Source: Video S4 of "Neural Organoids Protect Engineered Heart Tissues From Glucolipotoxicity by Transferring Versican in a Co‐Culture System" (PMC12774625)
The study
The authors grow engineered heart tissues and neural organoids, alone or together, in normal or high glucose and fatty acid, and test how the heart cells respond. They also test versican (VCAN), an extracellular matrix protein, as a treatment.

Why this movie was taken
It is one of three calcium recordings of neonatal rat cardiomyocytes: normal medium, high glucose/high fatty acid (HGHF), and HGHF plus versican. This one is HGHF + VCAN, as labelled. HGHF elsewhere in the paper means 33 mM glucose plus 200 µM palmitic acid; the versican dose and treatment time for this recording are not stated in the main text. Cells were loaded with the calcium dye Fluo-4 AM (shown in grey, brighter when calcium rises) and imaged at 37°C with a 20x objective at 10 frames per second. Single panel; an arrow labels neonatal rat cardiomyocytes. No clock is printed, and playback speed relative to real time is not stated. Scale bar 25 µm.

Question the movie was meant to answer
What are the size and rate of calcium transients, if any, in cardiomyocytes kept in HGHF with versican?

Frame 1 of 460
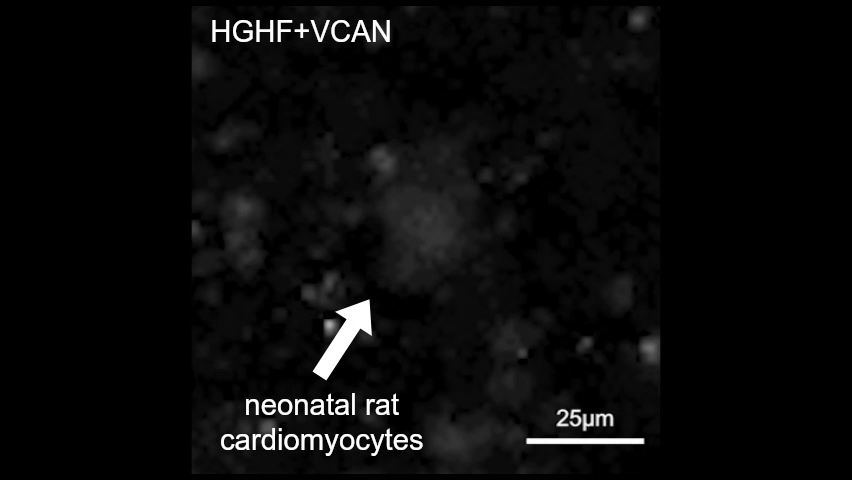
The arrowed neonatal rat cardiomyocyte is probably between beats, with low cytosolic calcium: Fluo-4 gives only a faint, diffuse glow across a cell body roughly 20 µm wide. One frame cannot prove this, because Fluo-4 brightness also depends on dye loading and cell thickness, so a resting cell and a poorly loaded one could look alike.

In cardiomyocytes generally, an action potential opens L-type calcium channels, and the entering calcium triggers ryanodine receptors to release much more from the sarcoplasmic reticulum. Calcium binds troponin C and the myofilaments contract; SERCA and the sodium–calcium exchanger then clear it. Neonatal cells have sparse T-tubules and lean more on entry across the surface membrane, and many beat spontaneously. Each beat should therefore appear as a rapid, cell-wide Fluo-4 rise followed by a slower fall.

High glucose with palmitate can impair this cycle through oxidative stress, leaky ryanodine receptors and weaker SERCA. The recording asks whether cells given versican in that medium still produce transients, and how large and frequent they are. Versican's route of action cannot be read from calcium alone.

Small brighter spots around the cell are probably dye-retaining debris, cell fragments or other cells; whether they cycle with the cardiomyocyte will help distinguish these.

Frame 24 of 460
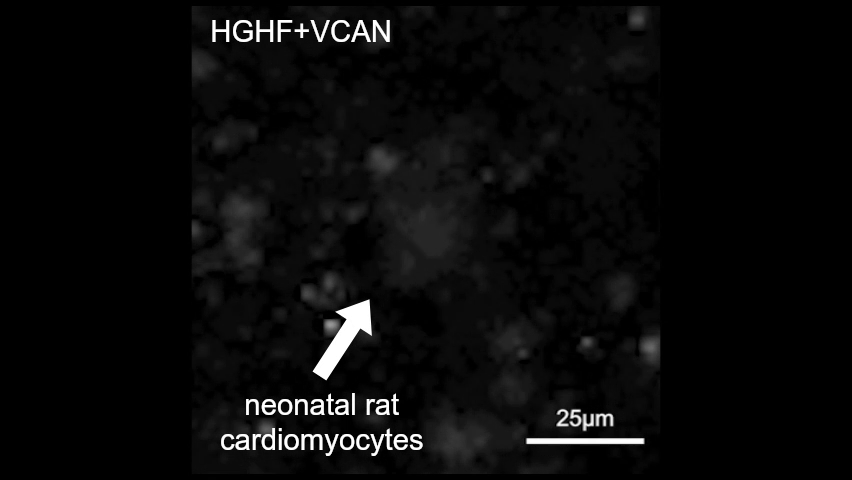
The arrowed cardiomyocyte fires no calcium transient in this stretch; it finishes clearing calcium from a beat that began before the recording. Fluo-4 over the cell centre falls by about a fifth, mostly within the first ten frames, then levels off, while the small bright spots nearby hold their brightness. A fall that is steep and then flat makes lamp drift or bleaching unlikely, and fits SERCA refilling the sarcoplasmic reticulum and the sodium–calcium exchanger exporting the rest. The first note's "between beats" was therefore late recovery rather than full rest. Spots on either side also settle outward by a few tenths of a micrometre over the first few frames, as a sheet relaxing after contraction would allow.

These 24 frames contain only nine different images, each repeated for up to four frames. If each image is one acquisition at 10 per second, the quiet period so far lasts about 0.9 s. The spots look more like debris or trapped dye than beating cells.

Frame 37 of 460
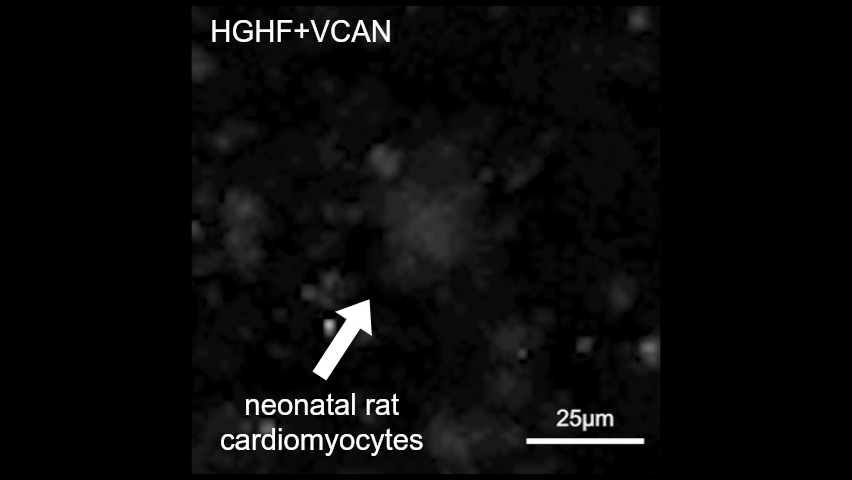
The arrowed cardiomyocyte fires a calcium transient and the culture contracts, so it still couples calcium release to force in HGHF with versican. Fluo-4 rises to about 2.2 times rest across the whole cell body in a single new image, then has lost roughly 70% of that rise by the end, some 0.4 s later if each distinct image is one acquisition at 10 per second. The abrupt, cell-wide rise fits an action potential opening L-type channels and triggering sarcoplasmic reticulum release, rather than a slow leak or a local spark; the slower fall fits SERCA and sodium–calcium exchange still at work. The upstroke and true peak are too fast to resolve.

The compact spots on either side keep their brightness but are tugged inward, the furthest by about 1.3 µm, with the pull peaking one or two images after the calcium. That delay is expected as calcium binds troponin and myofilaments shorten, although which cell pulls cannot be told.

A fainter patch toward the scale bar brightens in the same image, across a dark gap. It is probably a second cardiomyocte coupled through gap junctions, or an out-of-focus layer. One transient gives no rate.

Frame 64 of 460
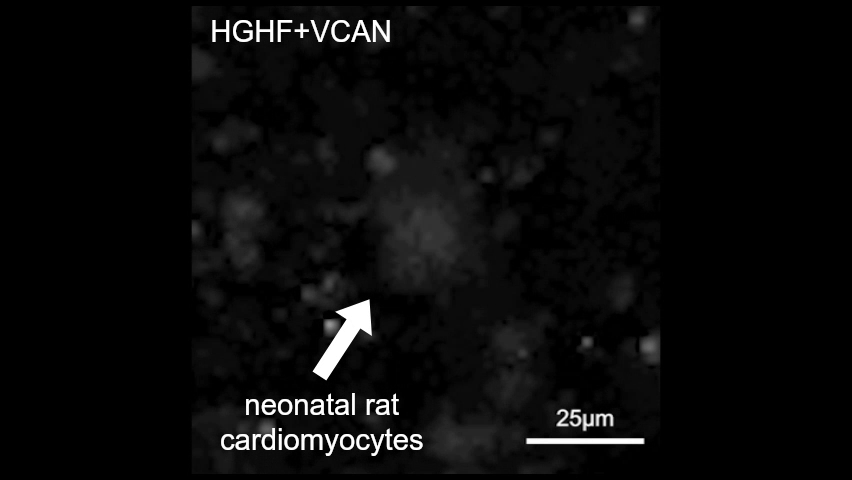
The arrowed cardiomyocyte keeps clearing calcium, rests, then begins a second release. Fluo-4 over the cell body falls gradually from its partly recovered level to a low, fairly flat one, then steps up in a single new image at the end, to roughly the level where this stretch began. The slow decline fits SERCA and sodium–calcium exchange finishing the earlier transient, and the low plateau fits a resting interval in which the sarcoplasmic reticulum stays refilled and its release channels recover.

The late step is much faster than the decline and spans most of the cell body, as expected for another triggered release. The spots, which finished moving back outward early in the stretch, have not yet been pulled again, so this is probably the foot of an upstroke caught before contraction; its peak is still unknown. The patch toward the scale bar makes a small rise in the same image, which supports a shared rhythm between it and this cell. A repeat rate should wait for further transients.

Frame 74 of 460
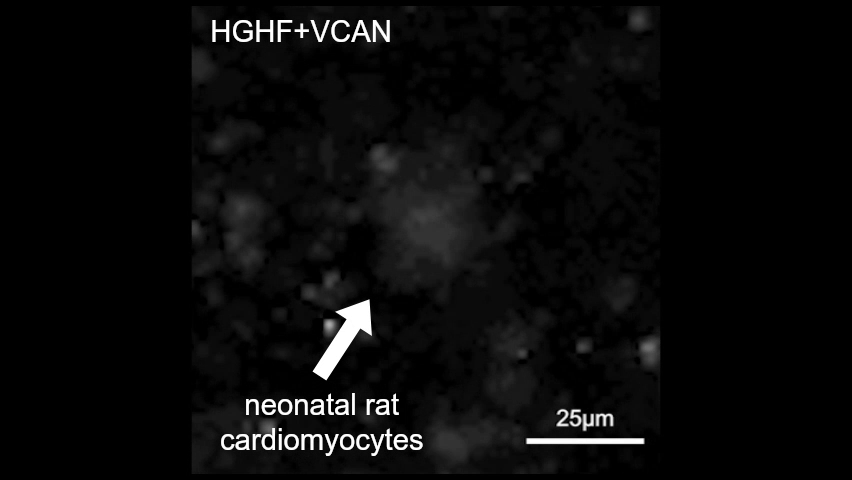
The cardiomyocyte completes a second, clear calcium transient and the culture contracts again, so it can re-excite and release stored calcium after recovery. Fluo-4 jumps across the whole cell body within two frames of the last note, which confirms the earlier step as the foot of this upstroke, then falls over the next eight to near that starting level. The decay again fits SERCA and sodium–calcium exchange clearing calcium.

The spots on either side are drawn in by about 1.2 µm and are still held there when Fluo-4 has lost about two-thirds of its rise. Force outlasting the free calcium is expected, because calcium leaves troponin and cross-bridges detach with a delay.

The patch toward the scale bar brightens and fades with the cell, while most of the gap between them stays dark, again fitting a coupled second cardiomyocyte; a shared out-of-focus layer remains possible.

The two peaks are 39 frames but only 14 distinct images apart: about 1.4 s, or 43 per minute, if each image is one acquisition at 10 per second. One interval cannot establish regularity, nor versican's effect.

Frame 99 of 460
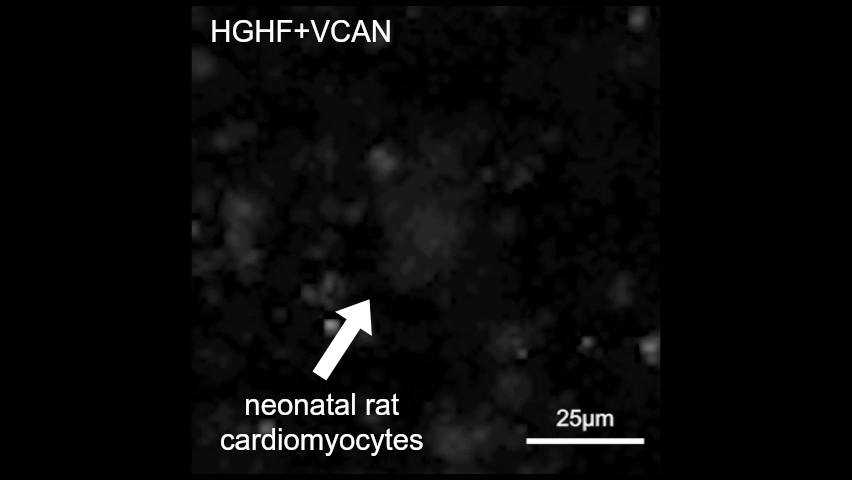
The cardiomyocyte fires no new transient but finishes clearing calcium from the second one, and the culture relaxes. Fluo-4 falls most over roughly the first half of this stretch, then creeps down to a faint glow, while the spots on either side slide back outward within about six frames and then stay put. The level reached in the last note was therefore still part of the recovery, not rest.

A fast then slow fall is what declining calcium would produce: SERCA and the sodium–calcium exchanger pump less as their substrate runs low, and calcium leaves troponin and other buffers, including Fluo-4 itself, only gradually. If each distinct image is one acquisition at 10 per second, nearly all of the transient is gone about 0.7 s after the peak, and only a weak tail lasts to 1.2 s. In other work, high glucose for 72 h slowed this decay in neonatal rat myocytes (PMC13119379); whether this cell is slowed needs the other recordings.

If the cell beats regularly, the next upstroke should come within about five to ten frames.

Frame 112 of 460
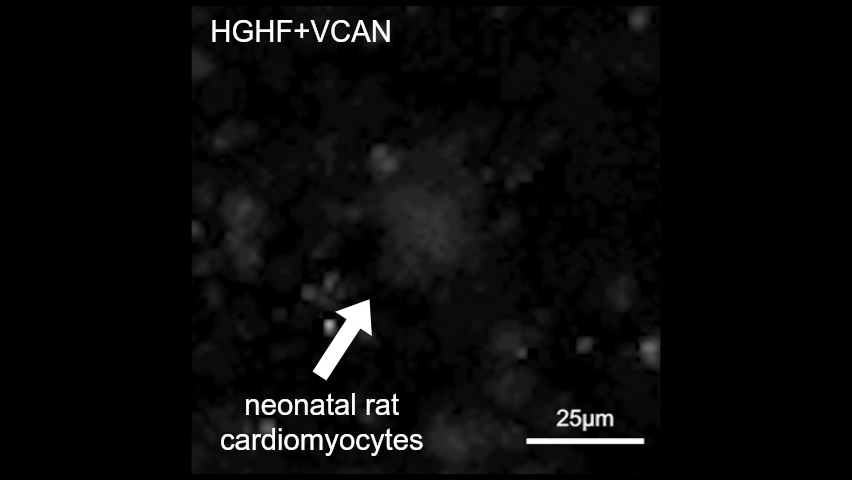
The cardiomyocyte fires a third calcium transient with another contraction, and its beating now looks rhythmic. Fluo-4 rises across the whole cell body within three frames of the last note, then fades over about ten, ending still above its starting level. This peak comes 36 frames after the second, against 39 between the first two, which is 13 and 14 distinct images. Such even spacing fits a repeating action potential, set by this cell or a coupled neighbour, better than random release from leaky ryanodine receptors. The store evidently refills enough between beats to release again.

If each distinct image is one acquisition at 10 per second, the rate is about 44 per minute, slower than the 129 per minute reported for one set of neonatal rat cultures (PMC3440323), though rates depend on density and medium.

The spots on either side are pulled in by over 1 µm just after the calcium peak and are moving back by the end. The patch toward the scale bar brightens with the cell for a third time. The rise is weakest in the gap and grows again at the patch, so light spreading from the arrowed cell alone cannot explain it; an electrically coupled cardiomyocyte can. Versican's share still needs the HGHF-only recording.

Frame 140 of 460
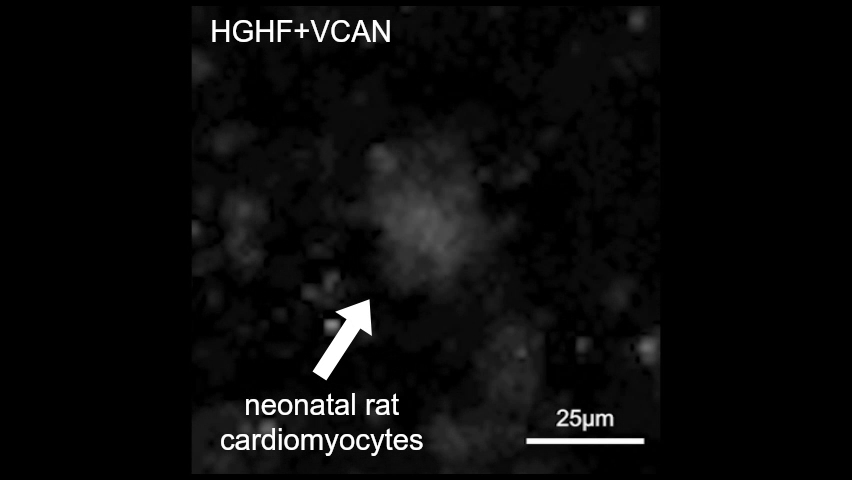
The cardiomyocyte finishes clearing calcium from the third beat, rests, then fires a fourth transient. Fluo-4 sinks over roughly half the stretch, stays low and nearly flat, and rises across the whole cell body in the last two frames. The flat stretch suggests that removal by SERCA and sodium–calcium exchange has come into balance with calcium leak and entry before the next beat. No gradual climb precedes the upstroke, only one image caught partway up, so a large store leak building toward release is not evident, though small local releases would be lost in this dim signal.

The interval is 38 frames, or 14 distinct images, in line with the earlier 14 and 13, which supports steady pacing at about 1.4 s per beat. The true peak may fall between acquired images, so small beat-to-beat differences in size cannot be read.

The patch toward the scale bar brightens and broadens again while the compact spots do not brighten, which argues against a lamp flicker and again fits a coupled neighbour. By the last frame those spots have begun to be drawn inward, as contraction follows.

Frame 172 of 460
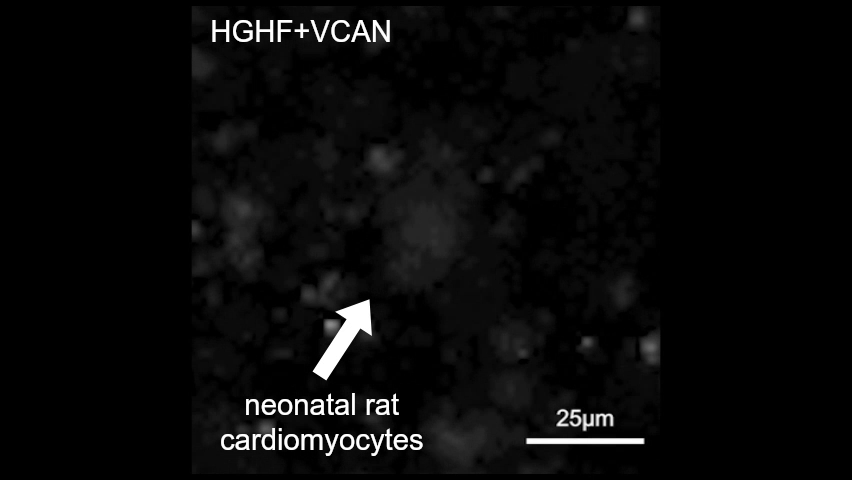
The cardiomyocyte clears the calcium of its fourth beat and then rests, with no extra release before the next beat is due. Fluo-4 across the cell body falls mainly within the first 11–16 frames, then stays low and almost flat to the end. The lack of a secondary rise gives no sign of early re-excitation or large spontaneous store release, which leaky ryanodine receptors can cause in stressed myocytes; small sparks would be missed in this dim signal.

The early levelling again puts most removal within about 0.4–0.6 s if each distinct image is one acquisition at 10 per second, although dye buffering still shapes the decay. The spots on either side reach their furthest pull, about 1.4 µm, one image after the calcium peak and are back in place by about the time Fluo-4 levels off, so relaxation is also complete well before the next beat.

The patch toward the scale bar fades alongside the cell to a small residual glow, again consistent with a coupled neighbour. At the earlier spacing, the fifth upstroke should come within a few frames.

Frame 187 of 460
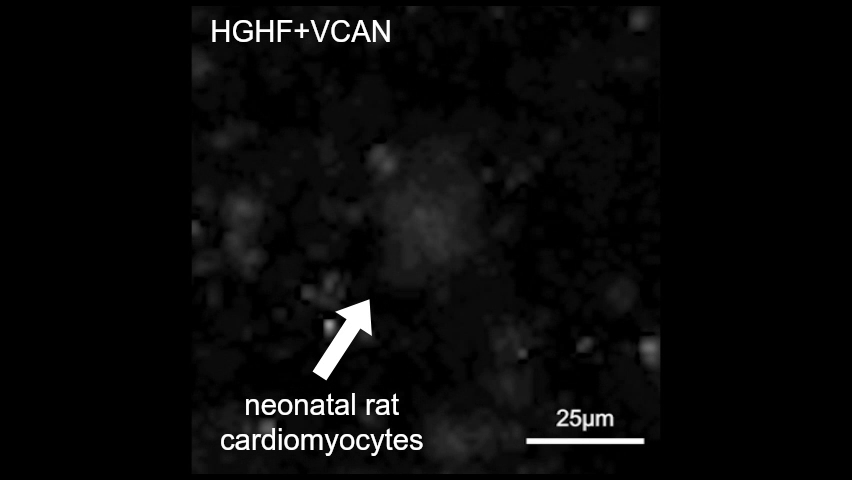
The cardiomyocyte fires its fifth calcium transient on schedule and has removed about three-quarters of that calcium signal by the end of the stretch. Fluo-4 jumps across the cell body four frames after the last note, then falls steadily over the next eleven or so. The peak comes 36 frames, or 13 distinct images, after the fourth, against earlier intervals of 13 and 14, and fits a stable pacemaker rhythm, with the sarcoplasmic reticulum ready to release each time.

The patch toward the scale bar rises in the same image and fades alongside the cell. Conduction in neonatal rat monolayers is about 19 cm/s (PMC5431527), which would cross the roughly 35 µm between them in about 0.2 ms, so a coupled neighbour should look simultaneous at this frame rate. A shared pacemaker cell elsewhere could drive both, so the movie cannot say which leads.

The decay so far takes about 0.4 s if each distinct image is one acquisition at 10 per second, matching the fourth beat. The flanking spots are again pulled inward just after the calcium rise.

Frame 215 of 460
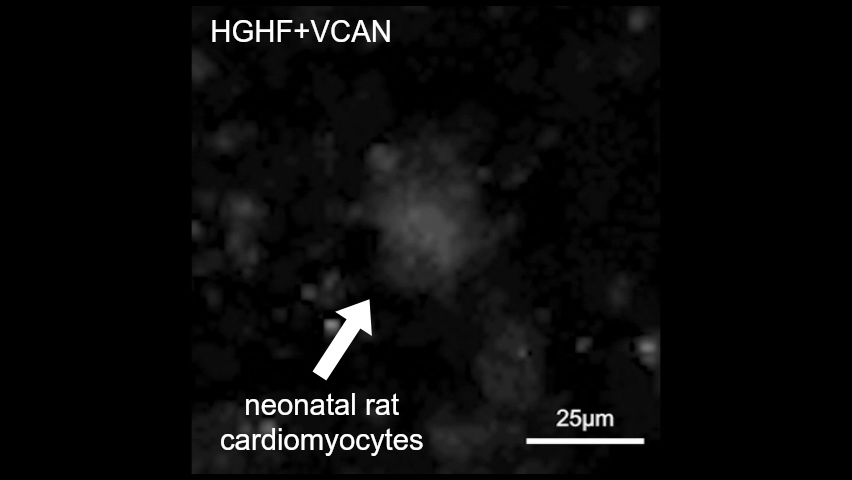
The cardiomyocyte finishes clearing its fifth beat, rests, then fires a sixth transient. Fluo-4 loses the remaining quarter of its rise over the first half of the stretch, consistent with a late tail as calcium leaves buffers and the last is pumped away. It then stays low and nearly flat before jumping across the whole cell body within the last five frames. As before the fourth beat, only one image is caught partway up, with no gradual climb before it, which favours a triggered release over a growing store leak.

From the second beat to the sixth, the spacing averages about 37 frames or 13.5 distinct images, with none missed: near 1.35 s, or 44 per minute, if each image is one acquisition at 10 per second. The central brightness probably reflects thicker cytoplasm holding more dye, rather than a release site, since the edges rise too.

The patch toward the scale bar again brightens and widens in the same step while the compact spots do not, supporting a shared rhythm. The gap between them also brightens slightly with the beat; a thin process or out-of-focus light could explain it.

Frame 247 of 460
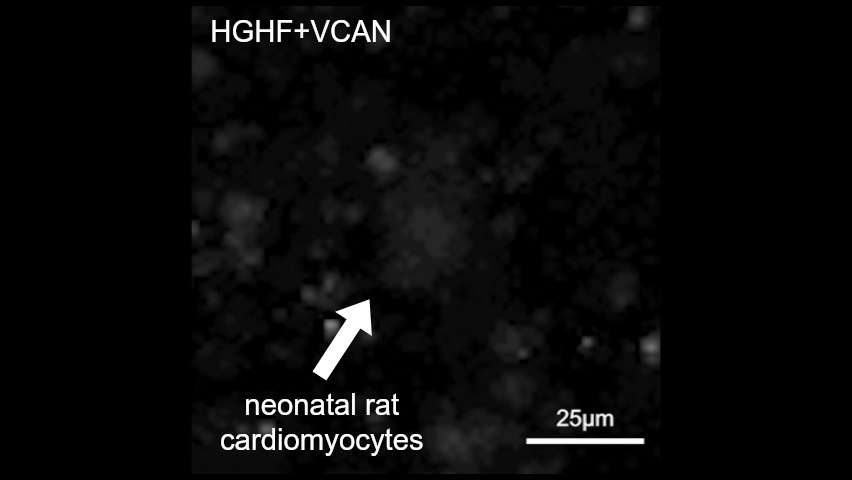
The cardiomyocyte clears the calcium of its sixth beat and returns to a quiet resting level. Fluo-4 drops with each new image from the start, most steeply over the first ten or so frames, and is close to flat by about 16. Any apparent hold at the top is only one image shown for several frames, so SERCA and the sodium–calcium exchanger overtake release and calcium entry within about 0.1–0.2 s of the brightest image. No second rise interrupts the rest, so there is again no sign of early re-excitation or a large spontaneous store release.

The flanking spots are drawn in and released again early in the stretch, so the beat is again both electrical and mechanical.

The patch toward the scale bar fades on the same course, leaving a small residual glow around a compact spot, as expected for a coupled neighbour. The gap between them dims too, although a faint background glow remains. Light spreading from the two cells or a thin process carrying the transient could both do this.

At the established spacing, the seventh upstroke is due within about five frames.

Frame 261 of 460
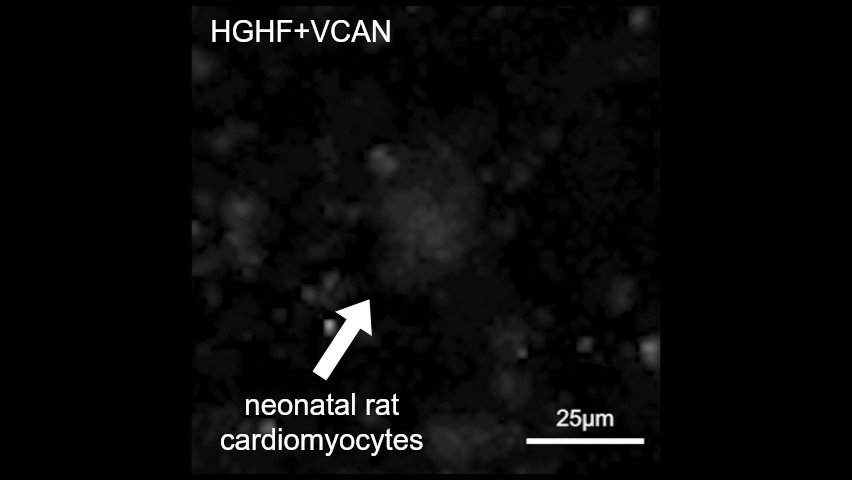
The cardiomyocyte fires its seventh calcium transient on schedule and quickly starts clearing it. Fluo-4 stays at the resting level for three more frames, then jumps across the whole cell body in one image. From the first peak to this one, six intervals average about 37 frames, or 13.5 distinct images, with no beat missed, so the pacemaker rhythm and the refilling of the sarcoplasmic reticulum have held steady under HGHF with versican.

Fluo-4 is already lower in the next image and has lost about three-quarters of its rise ten frames after the peak, with the largest drops early. That is the steep-then-shallow decline expected from SERCA and sodium–calcium exchange, without a plateau, as after the sixth beat.

The flanking spots are pulled inward by more than 1 µm just after the calcium peak, so each release still drives contraction. The patch toward the scale bar rises and fades with the cell again, so the shared rhythm persists.

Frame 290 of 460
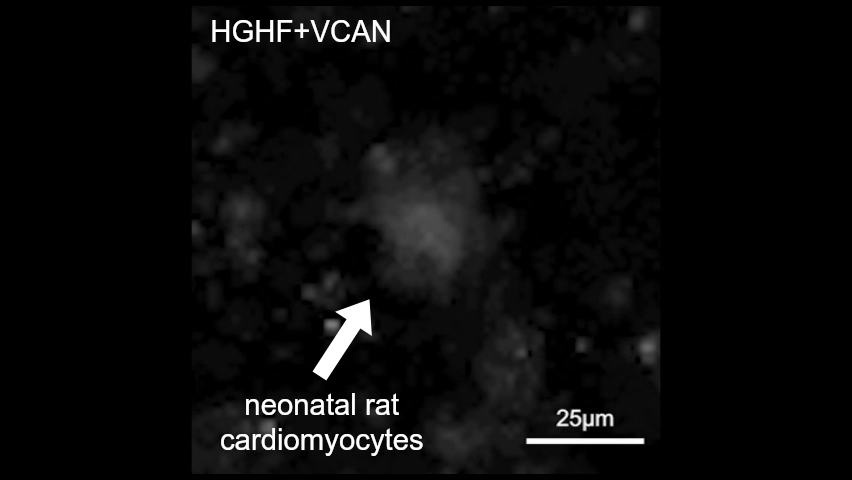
The cardiomyocyte completes recovery from its seventh beat, rests, and fires an eighth transient on schedule. Fluo-4 declines slightly over the first ten frames, stays low and nearly flat for about fourteen, then jumps across the cell body within the last five. The upstroke comes roughly 34–40 frames after the seventh, so the pacing continues with no missed or extra beat. A return to a similar low level before each beat suggests that calcium removal keeps pace with entry and release, without obvious diastolic overload, although uncalibrated Fluo-4 cannot give the resting concentration.

At this beat the glow extends a little beyond the resting outline, especially along the side edges. Thin cell margins, too faint to see at rest, probably share the release, though blur from the brighter centre could look similar.

The patch toward the scale bar rises and broadens toward the cell in the same step, while the compact spots do not, which again fits a coupled neighbour.

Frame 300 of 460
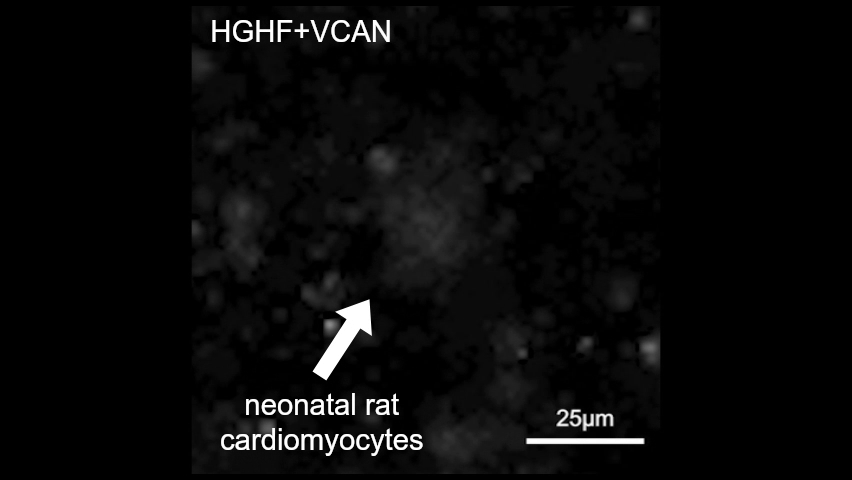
The cardiomyocyte clears the calcium of its eighth beat without a second release. Fluo-4 drops with each new image across the cell body and has lost about four-fifths of its rise by ten frames. The thin margins lose their signal as the centre dims, so removal, like release, spans the cell. SERCA and sodium–calcium exchange therefore still bring calcium down promptly after eight beats.

The brightest image is simply repeated for three frames, so its brief hold is not a calcium plateau. Counting distinct images, the beats so far come about every 13.6 images: near 1.36 s, or 44 per minute, if each is one acquisition at 10 per second, and this fall takes about 0.4 s.

The flanking spots reach their furthest inward pull an image or two after the calcium peak, and are on their way back by the end, so contraction still follows release.

The patch toward the scale bar fades in parallel, again fitting a coupled neighbour, while the compact spots keep their brightness.

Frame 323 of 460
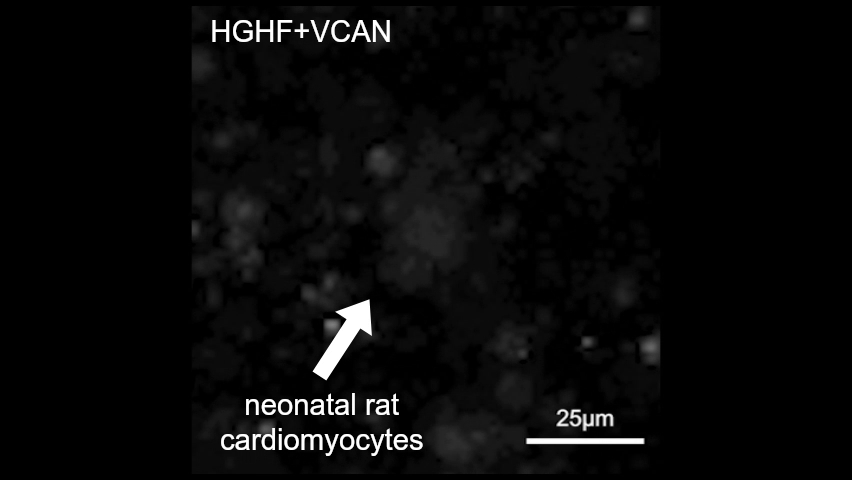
The cardiomyocyte removes the last of its eighth beat's calcium and rests, with no further release. Fluo-4 fades slightly across the cell body over roughly the first half of the stretch, the upper part of the cell dimming most visibly, then stays low and nearly flat. This small tail is probably calcium leaving troponin, other buffers and the dye itself as SERCA and sodium–calcium exchange finish clearing it. The flat stretch again gives no sign of large early store release, although sparks would be lost in so dim a signal.

The patch toward the scale bar also settles to a weak residual glow while most compact spots persist, so the neighbour appears to rest over the same period.

At least 33 frames have passed since the eighth upstroke without another. That still fits the roughly 37-frame rhythm, which puts the ninth upstroke within about five frames; a clear delay would be the first sign of unsteady pacing.

